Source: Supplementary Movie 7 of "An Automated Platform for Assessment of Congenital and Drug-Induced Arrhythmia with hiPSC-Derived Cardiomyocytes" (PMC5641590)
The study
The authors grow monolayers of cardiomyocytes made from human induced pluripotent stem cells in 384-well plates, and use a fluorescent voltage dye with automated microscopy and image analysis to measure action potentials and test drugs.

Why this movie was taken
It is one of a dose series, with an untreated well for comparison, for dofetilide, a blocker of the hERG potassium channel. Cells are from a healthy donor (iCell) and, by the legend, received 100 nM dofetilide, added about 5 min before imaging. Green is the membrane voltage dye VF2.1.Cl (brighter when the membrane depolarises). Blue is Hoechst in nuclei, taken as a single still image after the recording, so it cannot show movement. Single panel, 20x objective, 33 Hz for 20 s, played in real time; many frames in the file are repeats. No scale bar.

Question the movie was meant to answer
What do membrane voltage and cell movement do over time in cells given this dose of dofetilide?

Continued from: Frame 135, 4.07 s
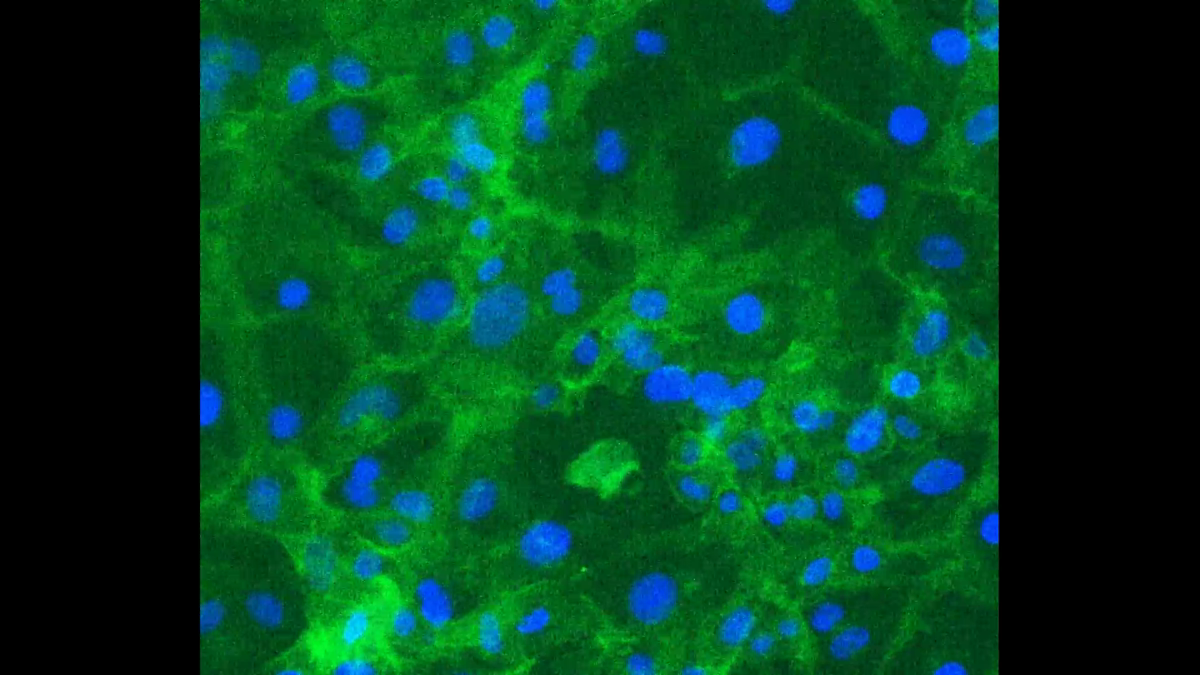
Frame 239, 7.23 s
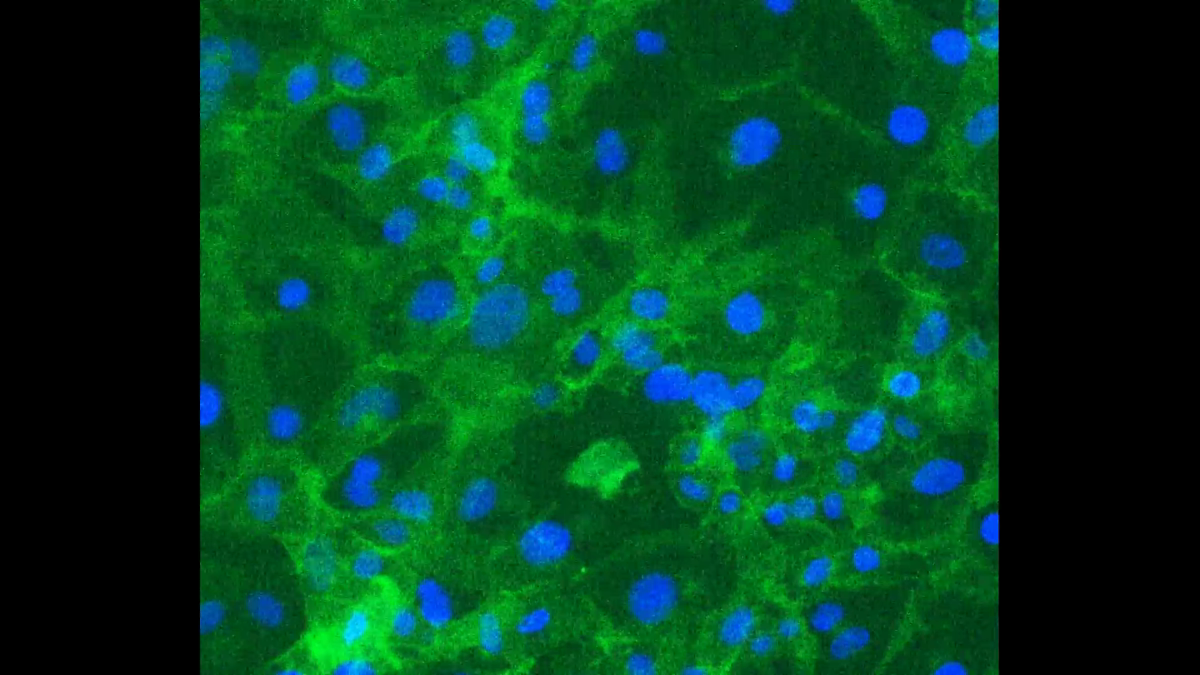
The sheet keeps up its fast, even rhythm. VF2.1.Cl crests five more times between 4.07 and 7.23 s, the last at about 7.05 s, and by 7.23 s the cells have lost more than half of that rise. The slight brightening in the flat cells from 7.0 s is therefore a true depolarisation, shared by the whole sheet. The rhythm hardly varies, which would fit one dominant trigger entraining coupled cells, or a sheet whose cells all oscillate with the same recovery time of calcium current.

The crests stay at about 5% and no full-size action potential breaks in. That sets this well apart from the 11 nM recording, where small oscillations mix irregularly with larger upstrokes, and fits a membrane that never repolarises far enough to recover its sodium current, although this remains an inference. The stained patch keeps its hook, and borders in the crowded cluster and beside the paired nuclei show no displacement in step with the rhythm, so shortening is absent or too small to see. The lowest level matches that before 4.07 s, arguing against bleaching.

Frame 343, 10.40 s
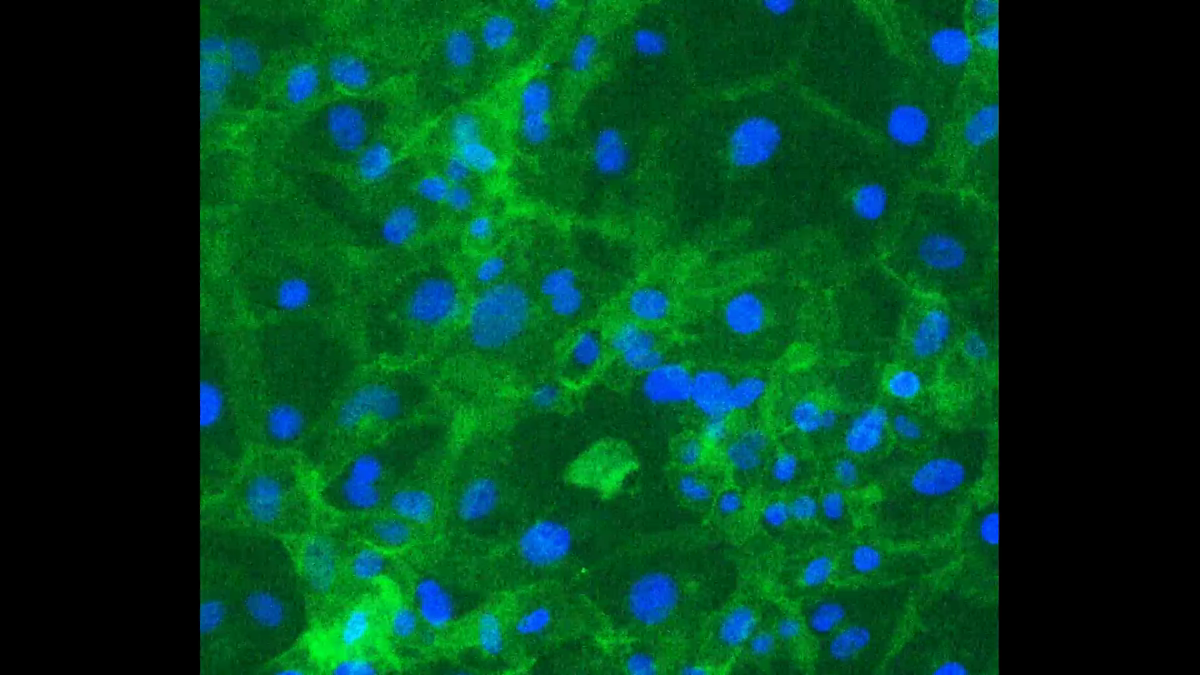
The sheet continues to oscillate without slowing. VF2.1.Cl crests at about 7.71, 8.32, 8.98, 9.59 and 10.20 s, and the grainy brightening near 10.15 s is the last of these depolarisations, lifting ridges, flat cells and the crowded cluster together. By 10.40 s more than half of that rise has gone. The falling phase takes about 0.3 s and runs almost straight into the next rise, so each cycle leaves little diastolic pause.

Such a steady cycle fits a balance in which calcium current reactivates at depolarised voltages and the potassium currents left after hERG block, probably IKs and remaining IKr, end each excursion. A fast pacemaker would look similar without a voltage reference. Regional timing differs by no more than about 20 ms, close to the measurement limit, so no wavefront or re-entry can be recognised within this field. The stained patch, ridges and crowded cluster keep their layout, and nothing moves visibly with the rhythm. Weak mechanical response would fit small calcium transients, which this movie does not report.

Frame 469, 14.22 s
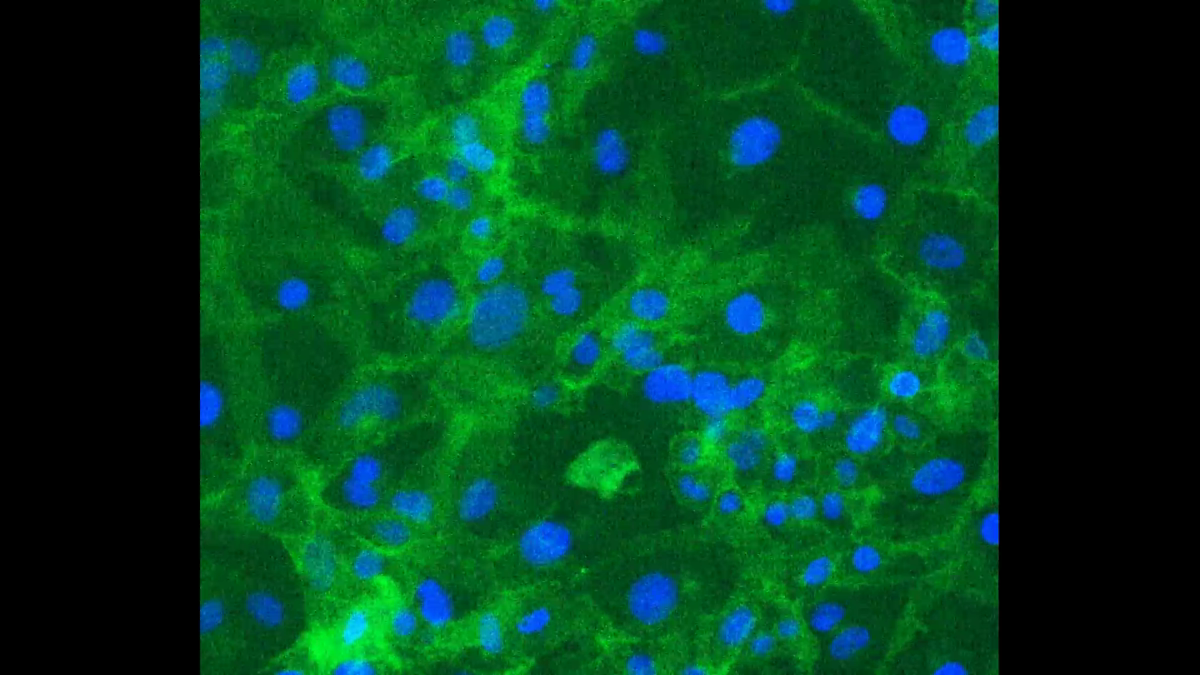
The sheet goes on depolarising about 95 times a minute. Six more crests pass between 10.40 and 14.22 s; the rise between about 13.8 and 14.0 s is the last, and the cells are most of the way down from it at 14.22 s. The crests remain close to 5% and evenly spaced, with no dropped cycle, long plateau or full-size action potential. The early afterdepolarisations expected of hERG block may therefore not appear as extra bumps on a normal action potential; the whole rhythm may consist of such oscillations. Automatic firing of small action potentials is the other reading.

Not every area follows equally. The dye swing is about 6% in the ridges, flat cells and crowded cluster but only 2 to 3.5% in the isolated patch and the largest dark cell areas, which may be less excitable or may mostly show background and scattered light. Cell outlines, including the hook on the stained patch, hold their positions through each cycle, so contraction and relaxation are not resolved. The lowest dye level is unchanged, so bleaching is slight.

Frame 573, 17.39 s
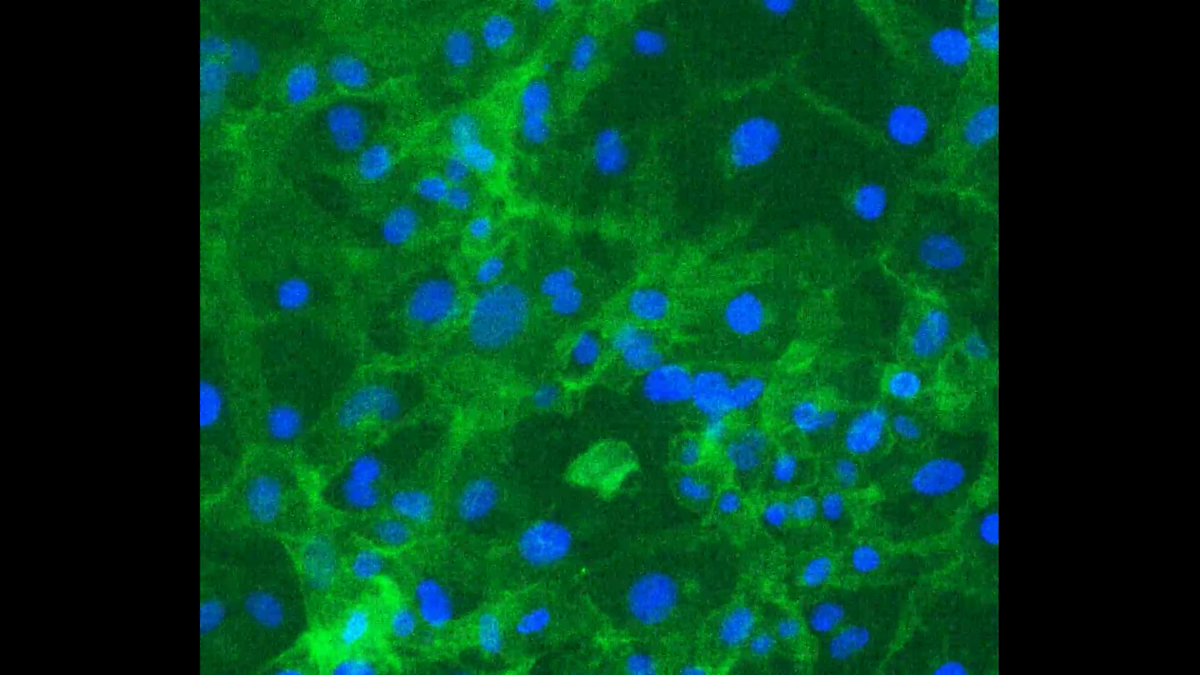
The sheet depolarises five more times between 14.22 and 17.39 s without changing its rhythm. The last crest is at about 17.18 s, and by 17.39 s VF2.1.Cl has lost most of that rise in the ridges and flat cells alike. Every cycle is a fast-rising, roughly triangular excursion: about 0.08 s up, then about half the fall in 0.14 s. The untreated well instead jumps within about one frame and holds a sloping plateau. A slower, smaller rise fits calcium-dominated depolarisation with most sodium current inactivated, though sampling here is too coarse to measure upstroke velocity properly.

The electrical rhythm has little visible mechanical counterpart. The stained patch keeps its hook, the borders above the large central nucleus stay in place, and no site shifts in step with the depolarisations. Contraction in the untreated well is plain in the same kind of recording, so shortening here is probably much weaker. Small, frequent depolarisations that leave little time for calcium stores to refill could explain that, but calcium was not imaged.

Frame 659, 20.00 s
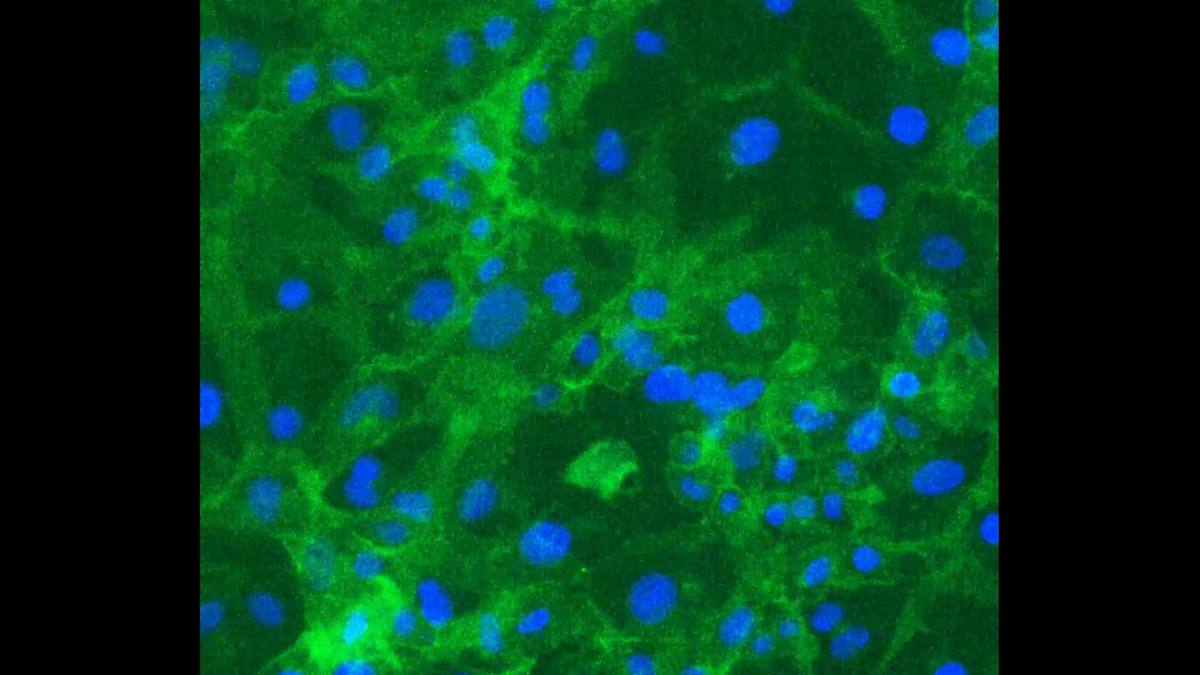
The sheet ends the recording still oscillating. VF2.1.Cl crests at about 17.78, 18.45, 19.06 and 19.73 s, and the cells are repolarising from the last crest at 20.00 s. That makes about 32 depolarisations in 20 s, counting the partly obscured one at the start, with an unchanged interval of about 0.63 s and no progressive loss of size. Repolarising currents can therefore still end every excursion at this dose, so the membrane is not locked at one depolarised voltage, but each excursion is small and brief.

The rise between 19.5 and 19.75 s is electrical: the dye brightens across the stained cells, while borders around the small central nucleus and the hook on the patch do not shift with it. The sheet thus shows fast voltage oscillation with no resolved contraction and no lasting remodelling. Repeated early-afterdepolarisation-like oscillation from a depolarised level is probably the best reading; rapid pacemaking cannot be excluded. Simple prolongation of full action potentials is not what this movie shows.

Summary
Gap junctions make this human cardiomyocyte sheet act as one electrical unit, and it oscillates throughout the recording. VF2.1.Cl brightens and dims about 32 times in 20 s, every 0.63 s, in ridges, flat cells and the crowded cluster together, with regional timing within about 20 ms. Each depolarisation lifts the dye by only about 5%, rises over about 0.08 s and is 90% over about 0.3 s after its crest. The swings are too small to notice easily by eye. The opening 0.5 s is poorly encoded, so the first cycle is distorted.

The cells show no resolved contraction. No border moves in step with the rhythm, whereas the same comparison picks out clear contractions in the untreated well. The ridges, crowded cluster and isolated patch keep their places, and the lowest dye level stays constant, so there is no lasting remodelling or marked bleaching.

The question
At the stated 100 nM dofetilide, membrane voltage cycles fast and regularly at about 95 per minute, with small, brief, triangular depolarisations and no visible movement. The untreated well depolarises about 37 times a minute, by about 14%, with near single-frame upstrokes, plateaus and obvious contraction. The sister wells fit a dose trend: at 3.7 nM long plateaus carry oscillations, and at 11 nM small oscillations mix irregularly with larger upstrokes. The likely reading is that strong hERG block depolarised the membrane, inactivating sodium channels and leaving calcium-driven, early-afterdepolarisation-like oscillations. In other iPSC-derived cardiomyocytes, hERG block depolarised the diastolic potential and in one preparation quickened firing (PMC3396384), and 100 nM dofetilide greatly raised contraction rate (PMC5573420). This movie cannot prove the mechanism: the dye has no voltage reference, each dose is a different well, and background affects percentage changes.

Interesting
1. Fast rhythm without resolved contraction. The oscillation is certain; its cause is not. Afterdepolarisations from a depolarised level are favoured over pacemaking or re-entry outside the field. Measure membrane potential by patch clamp, add a calcium-channel blocker or a hERG activator, and image calcium with contraction in the same well before drug and after washout.

2. Some areas follow weakly. The isolated patch and the large dark cell areas swing by 2 to 3.5%, against about 6% elsewhere. They could be non-myocytes, dead material or areas dominated by background. The crowded small nuclei lie among membranes that swing fully, so mainly dead cells there are less likely, though cells above or below could supply the signal. Use troponin and vimentin staining, a death marker and confocal stacks.

3. Nuclei vary widely in size, and some lie in touching pairs. This might reflect polyploid or binucleate cardiomyocytes, which could differ in electrical behaviour. The size range is clear, its meaning is not. Quantify Hoechst DNA content with troponin and border staining, then compare it with single-cell voltage traces.

